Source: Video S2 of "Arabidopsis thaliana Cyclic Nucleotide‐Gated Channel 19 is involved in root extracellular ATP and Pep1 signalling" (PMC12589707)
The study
Extracellular ATP (eATP) and the peptide Pep1 are damage signals in plants. The authors apply them to Arabidopsis thaliana roots and test whether the plasma membrane channel subunit CNGC19 plays a part in the root's response, comparing wild type (Col-0) with mutants.

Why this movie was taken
It shows one representative root of cngc19-1, a T-DNA insertion loss-of-function mutant; a companion movie shows Col-0 under the same treatment, and others show control solutions. The root expresses the cytosolic calcium sensor GCaMP3 from the 35S promoter (green, a single-colour intensity reporter, brighter when cytosolic free calcium rises). Single panel, with the root tip at the lower end. Images were taken every 5 s for a stated 300 s; the file has 59 frames. At 50 s (about frame 11), 1 µL of 0.3 mM eATP was added directly to the root tip. No clock or scale bar is visible in the two frames checked.

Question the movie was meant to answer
Does cytosolic calcium in a cngc19-1 root change after eATP is added, and if so when, where along the root and how strongly?

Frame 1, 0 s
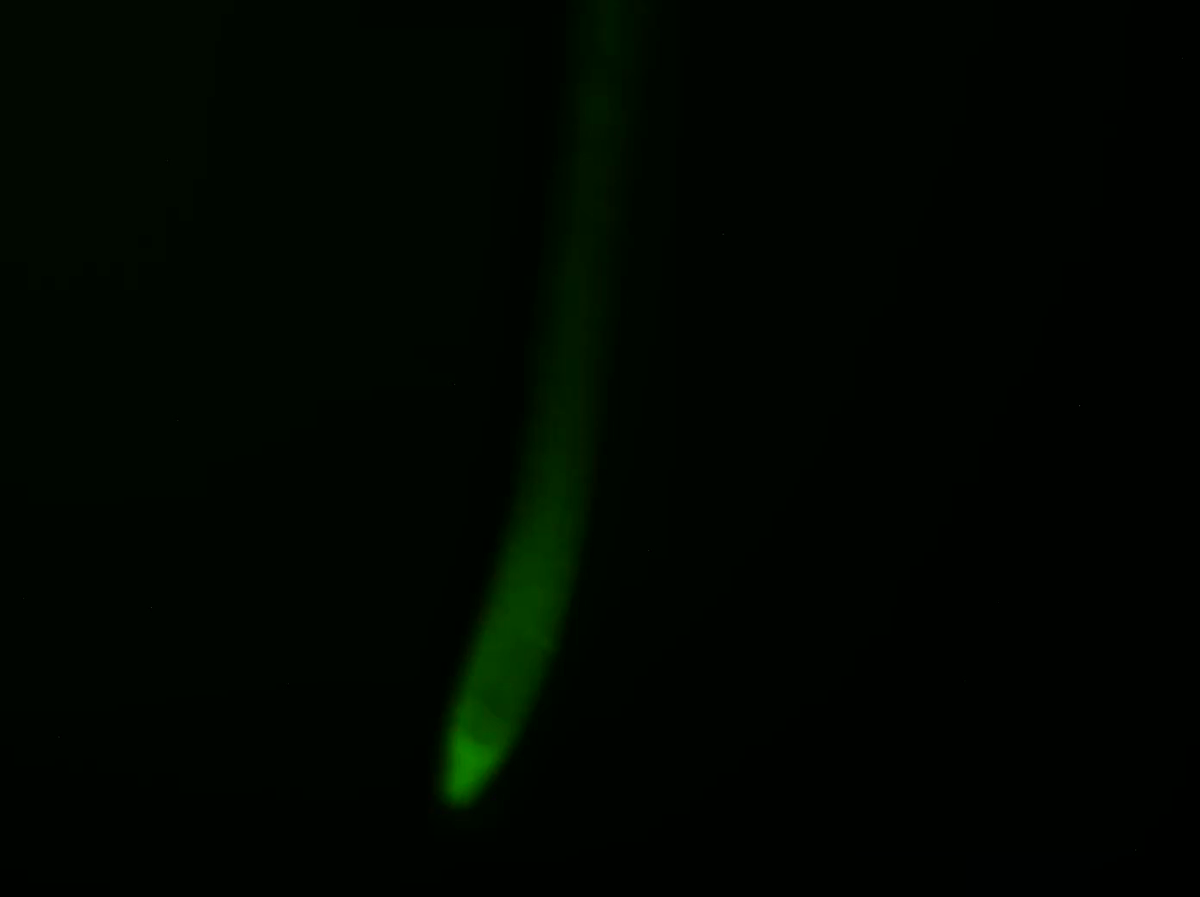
This Arabidopsis root seems to be at rest: cytosolic calcium is held low along the axis while GCaMP3, made in most cells from the 35S promoter, waits to report a rise. The cap sheathes the apex; behind it lie the meristem, then cells that elongate and mature toward the shoot. Plant cells keep cytosolic free calcium near 100 nM by pumping it out and into the vacuole, so opening a plasma membrane channel lets calcium flow in down a steep gradient. In other work, ATP leaking from damaged cells is sensed by the receptor kinase P2K1 (DORN1), and calcium rises within seconds to minutes. This root lacks functional CNGC19, so adding ATP at the tip will test how much of that entry, and any spread shootward, survives without it.

Before treatment, GCaMP3 is brightest in the extreme tip, probably the cap, moderate through the meristem region and faint in older tissue. With a single-intensity sensor this gradient need not mean high calcium at the tip: small, cytoplasm-rich cells and uneven expression could produce it, whereas large vacuoles squeeze the cytosol of older cells into a thin layer. Each region's later change from its own baseline will therefore be the informative measure.

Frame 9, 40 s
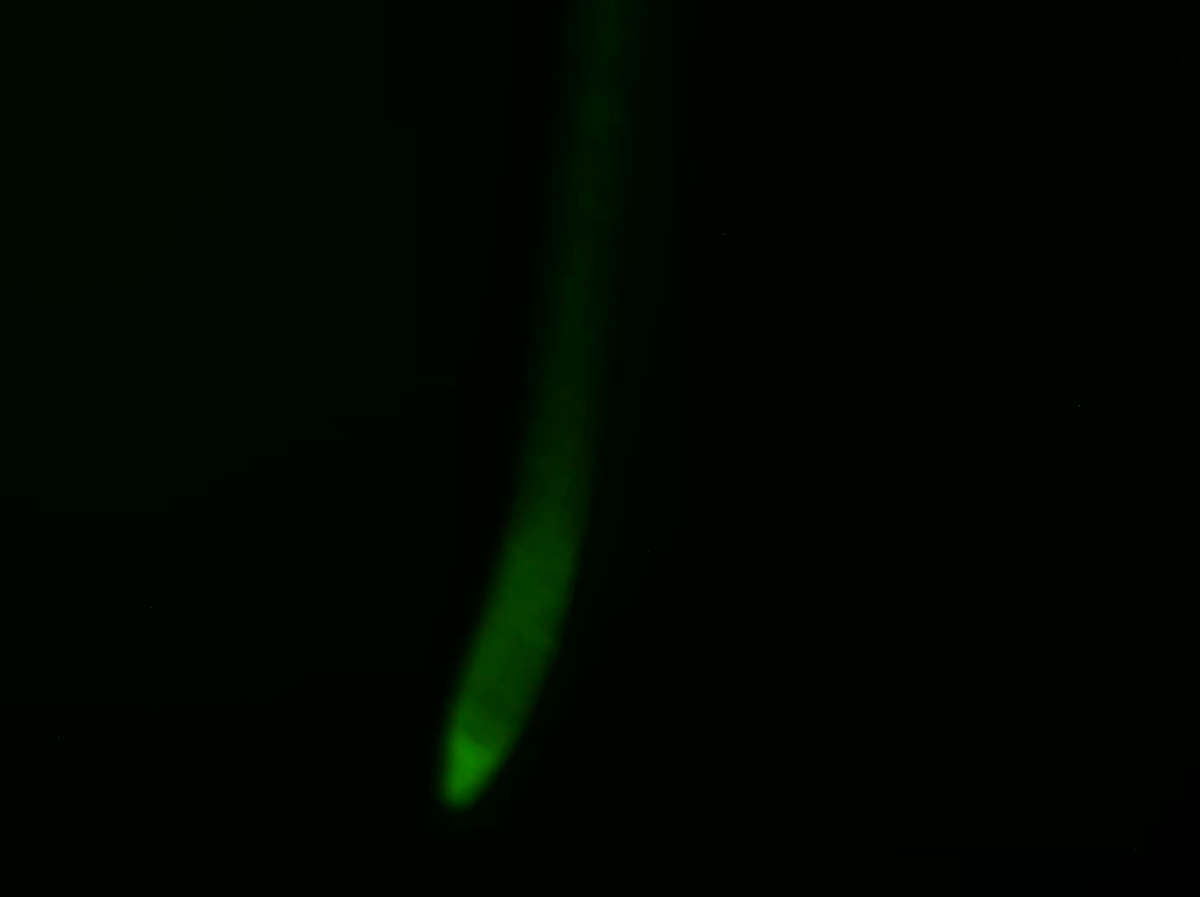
The root's cytosolic calcium stays at rest for these 40 s, with ATP still about 10 s away. GCaMP3 keeps the same profile, brightest at the apex, moderate through the meristem region and faint shootward, and no region brightens or dims beyond frame-to-frame flicker. No wave starts or travels along the axis, so calcium leak into the cytosol and removal by pumps and exchangers are probably close to balanced, even without functional CNGC19.

A flat trace cannot say whether resting calcium is normal in this mutant, because an intensity-only sensor gives no absolute concentration. It does show that illumination and mounting are not provoking a visible response, and that bleaching is slight on this timescale. A clear rise after 50 s would therefore stand out from a quiet baseline, although touch or fluid movement from adding the drop could also trigger calcium entry, which the control-solution movies must rule out.

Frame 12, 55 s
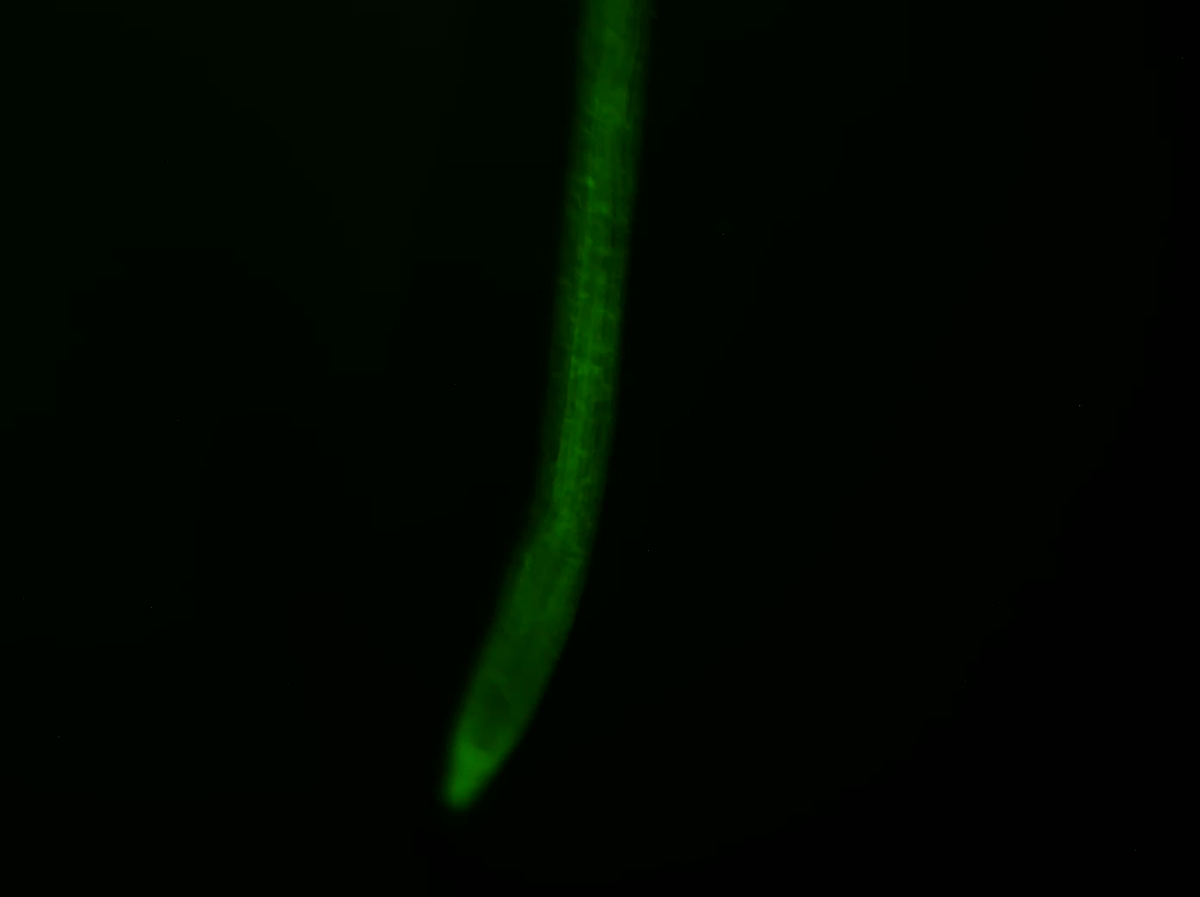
Cells in the older root, from about the elongation zone shootward, probably let calcium flood into their cytosol within 5 s of the drop. GCaMP3 is still faint there at 50 s, but at 55 s its signal summed across the root is about four to five times resting in the most shootward stretch, falling to about 1.4 times near the transition zone. It is brightest in the central files and in thin strands that are probably cytosol pressed around vacuoles. The cap and meristem do not join in; they drop by about a quarter when the drop lands at 50 s and only partly recover, and a similar dip under the salt control makes this probably optical.

This is no tip-to-shoot wave: the rise is weakest toward the treated end. The root shifts and bends as the drop lands, and in other work touch raises root calcium ahead of the two ATP-specific peaks (PMC10286661). The sodium chloride control of this same mutant gives a similar sudden older-root rise without ATP, so mechanical entry or fluid disturbance is the likeliest cause. Sharper focus exaggerates its local brightness, but focus alone would not multiply the summed signal. Some rapid entry therefore survives without CNGC19, and it probably does not need ATP.

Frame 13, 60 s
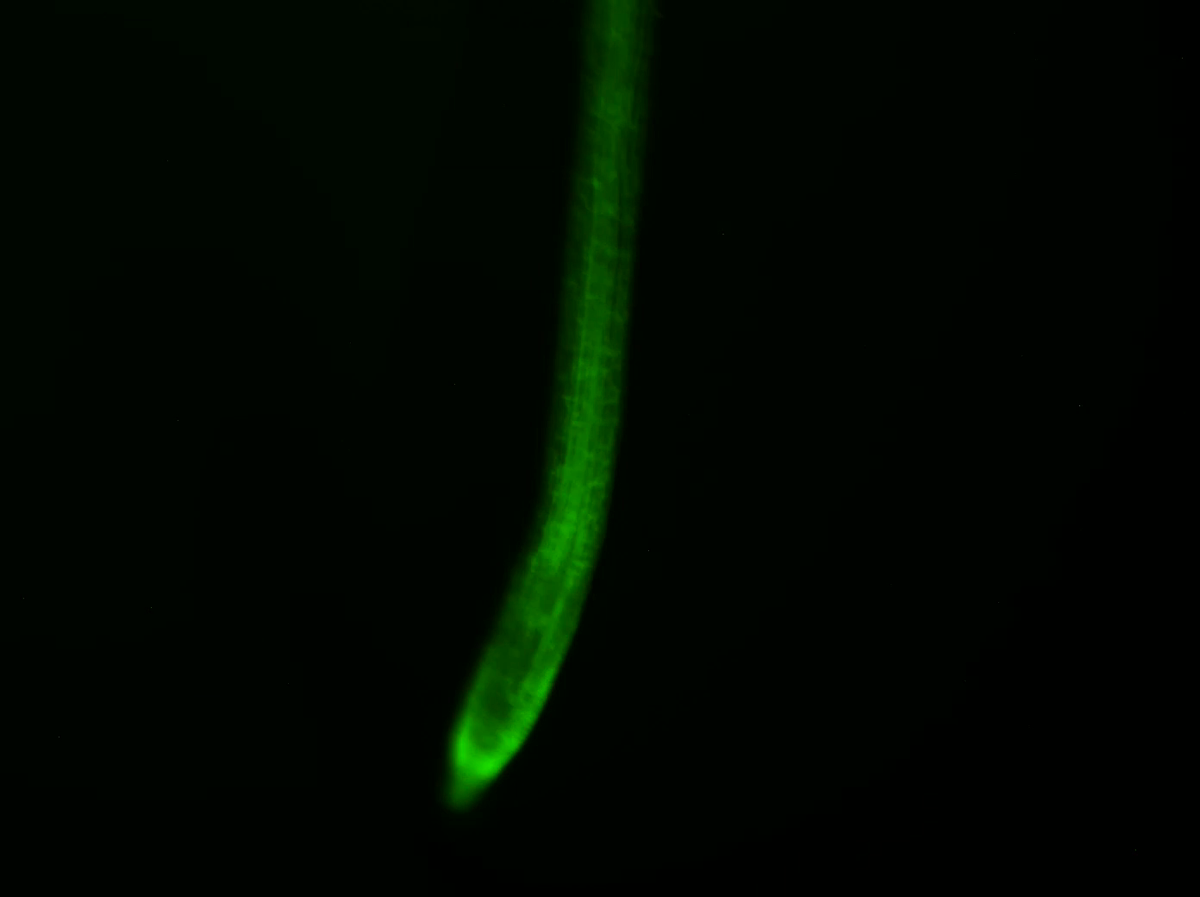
Cells in the outer layers of the root tip now raise their cytosolic calcium, 5 to 10 s after the drop. GCaMP3 brightens sharply in a shell around the meristem, probably lateral root cap and young epidermis, strongest just behind the extreme cap and extending farther shootward along one flank. The outermost cap changes little, and the meristem core brightens much less. The root is still bending, but the meristem moves less than half as far as in the previous 5 s, and the sodium chloride control of the same mutant shows no such shell, so bending or touch is an unlikely cause.

Surface cells meet ATP first, and uneven wetting could explain the stronger flank, so this pattern fits P2K1-triggered calcium entry. The dim core may be shielded from ATP or simply make less sensor. The older root's rise meanwhile advances toward the tip: the elongation zone roughly doubles its signal in this step. Two responses are thus approaching each other, one from the treated apex and one from the older root. Entry at the tip does not strictly need CNGC19; CNGC2, CNGC4 and CNGC6 contribute to the root ATP response in other work (PMC10286661). Whether it is weakened needs comparison with Col-0.

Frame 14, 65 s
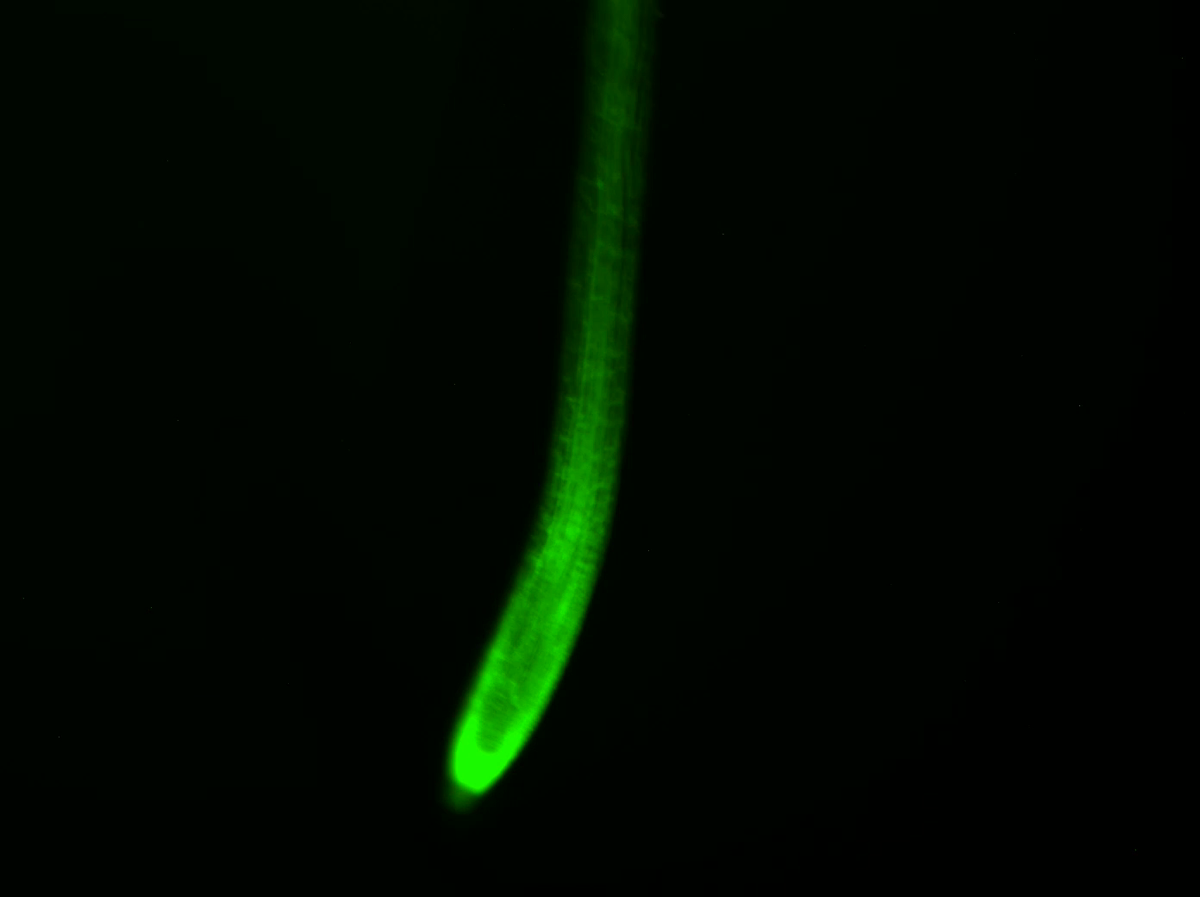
The root tip's calcium response is growing and spreading, 10 to 15 s after the drop. The shell of lateral root cap and young epidermis is now so bright that GCaMP3 clips the display, so its peak cannot be judged. Both flanks are bright well up the meristem, and the earlier one-sidedness looks more like a difference in timing or wetting than lasting insensitivity. The meristem core rises too, still dimmer than the shell, so it does contain working sensor. Its lag could reflect ATP diffusing inward or a signal passed between cells; slightly sharper focus adds some contrast.

The older root is past its peak only at its shootward end, where pumps and exchangers are probably starting to clear the first rise. Nearer the tip, the elongation and transition zones are still climbing, so the older root's response is still moving tipward and now meets the tip response. The salt-treated mutant root also shows a tipward advance of this kind, but its meristem stays dark, so the strong meristem rise here is the part that needs ATP. It persists without CNGC19, though a smaller or slower response than Col-0's remains possible.

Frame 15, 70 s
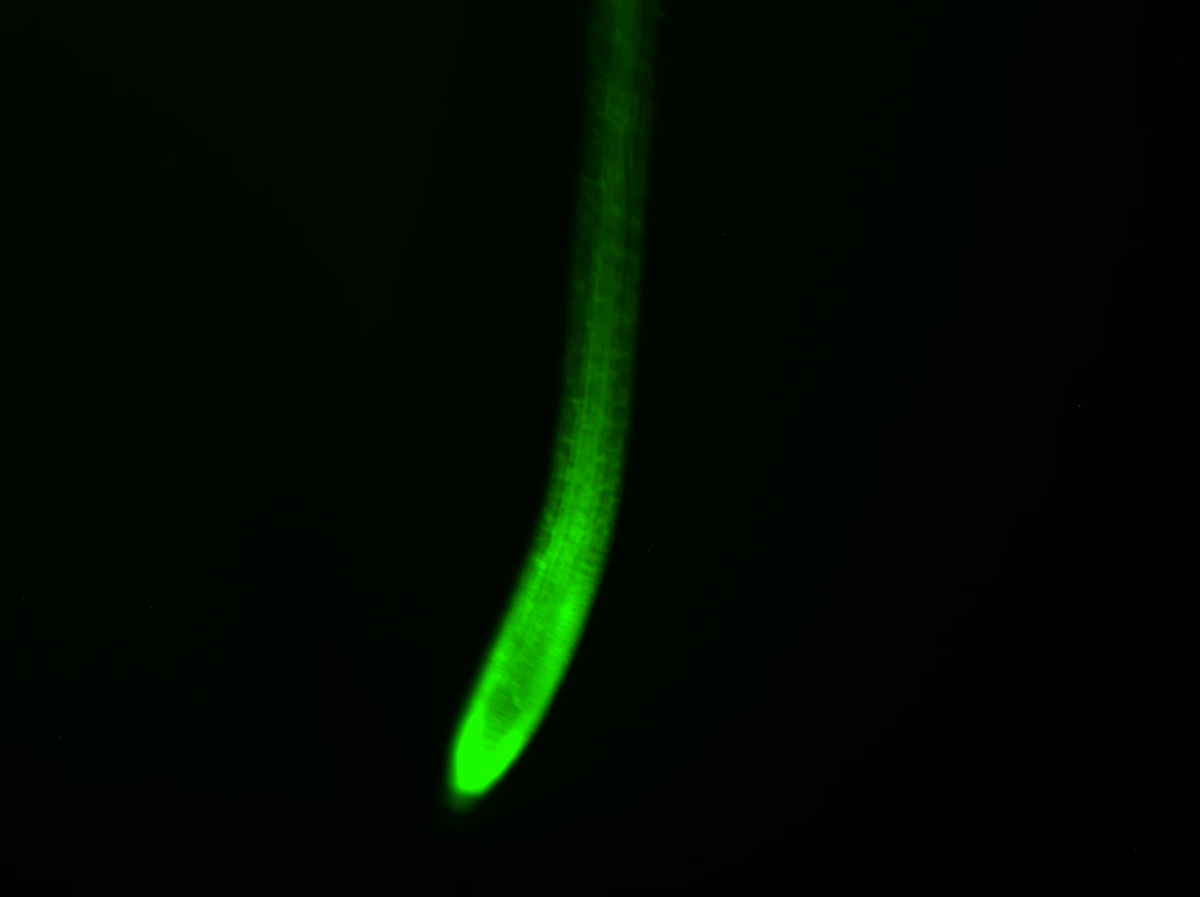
Calcium entry is now strongest in growth upstream of the already bright tip, in the upper meristem and probably the transition zone, 15 to 20 s after the drop. There GCaMP3 rises in both flanks, most in a broad stretch along one of them, and the inner tissue between them brightens too. The apical core changes less and still reads as a dimmer pocket. Tip cells clip the display, so their continued rise or plateau is hidden.

The upper meristem is the last part of the axis behind the cap to rise, reaching half its climb at about 62 s, after the distal meristem at about 60 s and the transition zone at 58 to 60 s. It is therefore filled from both sides, by tip tissue and by the older root's tipward advance, rather than by one shootward wave. The delay from the tip is shorter than one 5 s sampling step, too short for a speed and probably too short for ATP to diffuse that far; the drop may have wetted the flanks, or cells may relay the signal. The older root keeps dimming from its shootward end. CNGC19 is not strictly required for this region to respond.

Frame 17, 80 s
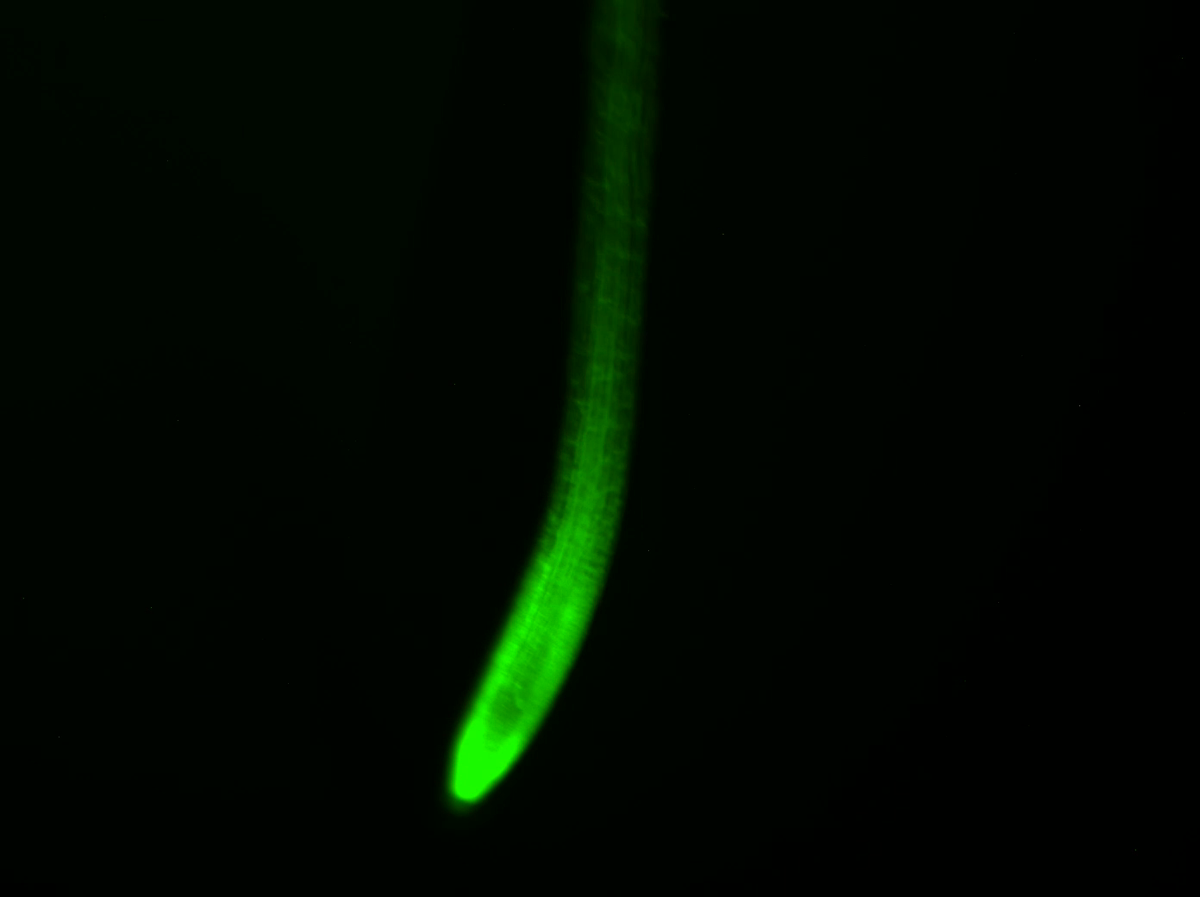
Calcium removal now outpaces entry in the transition zone, 20 to 30 s after the drop, while the extreme cap only now joins the response. GCaMP3 dims through the transition zone and the flank that was brightest at 70 s, and the older root keeps fading, so pumps and exchangers are probably returning cytosolic calcium toward rest there. The tissue ahead was already high from the first response, so this retreat does not show how far a tip signal could have travelled.

The tip is not following in step. The opposite flank of the meristem brightens by 75 s and stays high, so the two sides peak at different times, consistent with uneven ATP arrival. The outermost cap, which stayed dim while the shell behind it clipped, nearly doubles its signal between 70 and 80 s; the tip moves far too little to explain that. These cells touch the drop yet rise 15 to 20 s after the shell, so they may sense ATP less readily or receive the signal from the cells behind them. The apical core remains a dim pocket. Sustained ATP exposure probably keeps tip entry active without CNGC19, but clipping hides its course.

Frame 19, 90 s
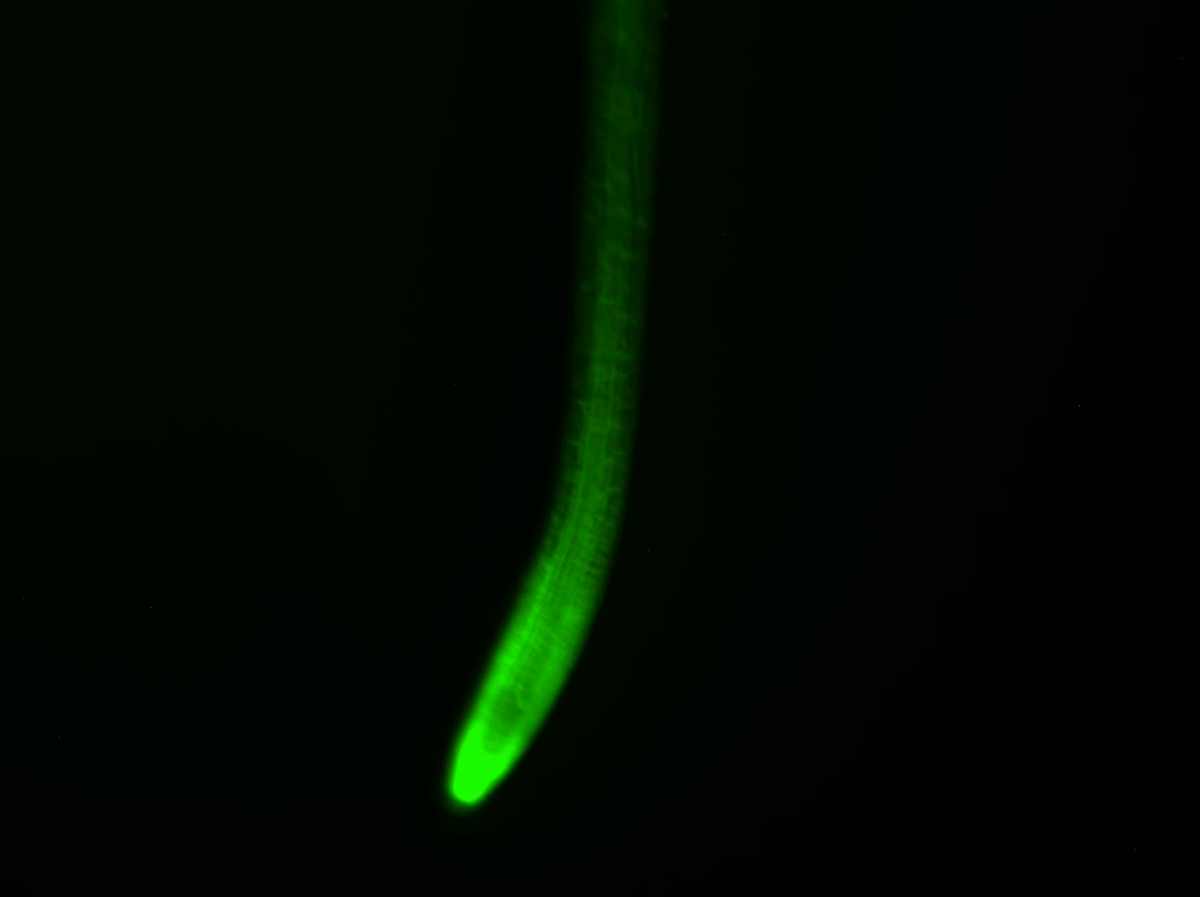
Calcium recovery, first seen in the transition zone, now extends down through the meristem, 30 to 40 s after the drop, while the extreme cap keeps rising. GCaMP3 fades steadily through the transition zone and both meristem flanks, with the later-peaking flank staying brighter. The older root dims only slightly more, and no second wave starts along the axis. Bleaching was slight before treatment, so pumps and exchangers probably now outpace a shrinking influx. Receptor desensitisation, or ATP being diluted or hydrolysed at the surface, could each reduce that influx.

The retreat is toward the apex: the dim core extends tipward as tissue around its apical end drops below clipping, leaving the clipped signal more confined to the cap and distal shell. The outermost cap runs the other way, gaining about 30% in these 10 s until it too nears clipping. Calcium entry is thus still starting or building at the very tip while the meristem recovers, as expected if exposure to ATP lasts longest there or if these cells respond slowly. Clearance and this late cap rise both proceed without CNGC19; their rates need comparison with Col-0.

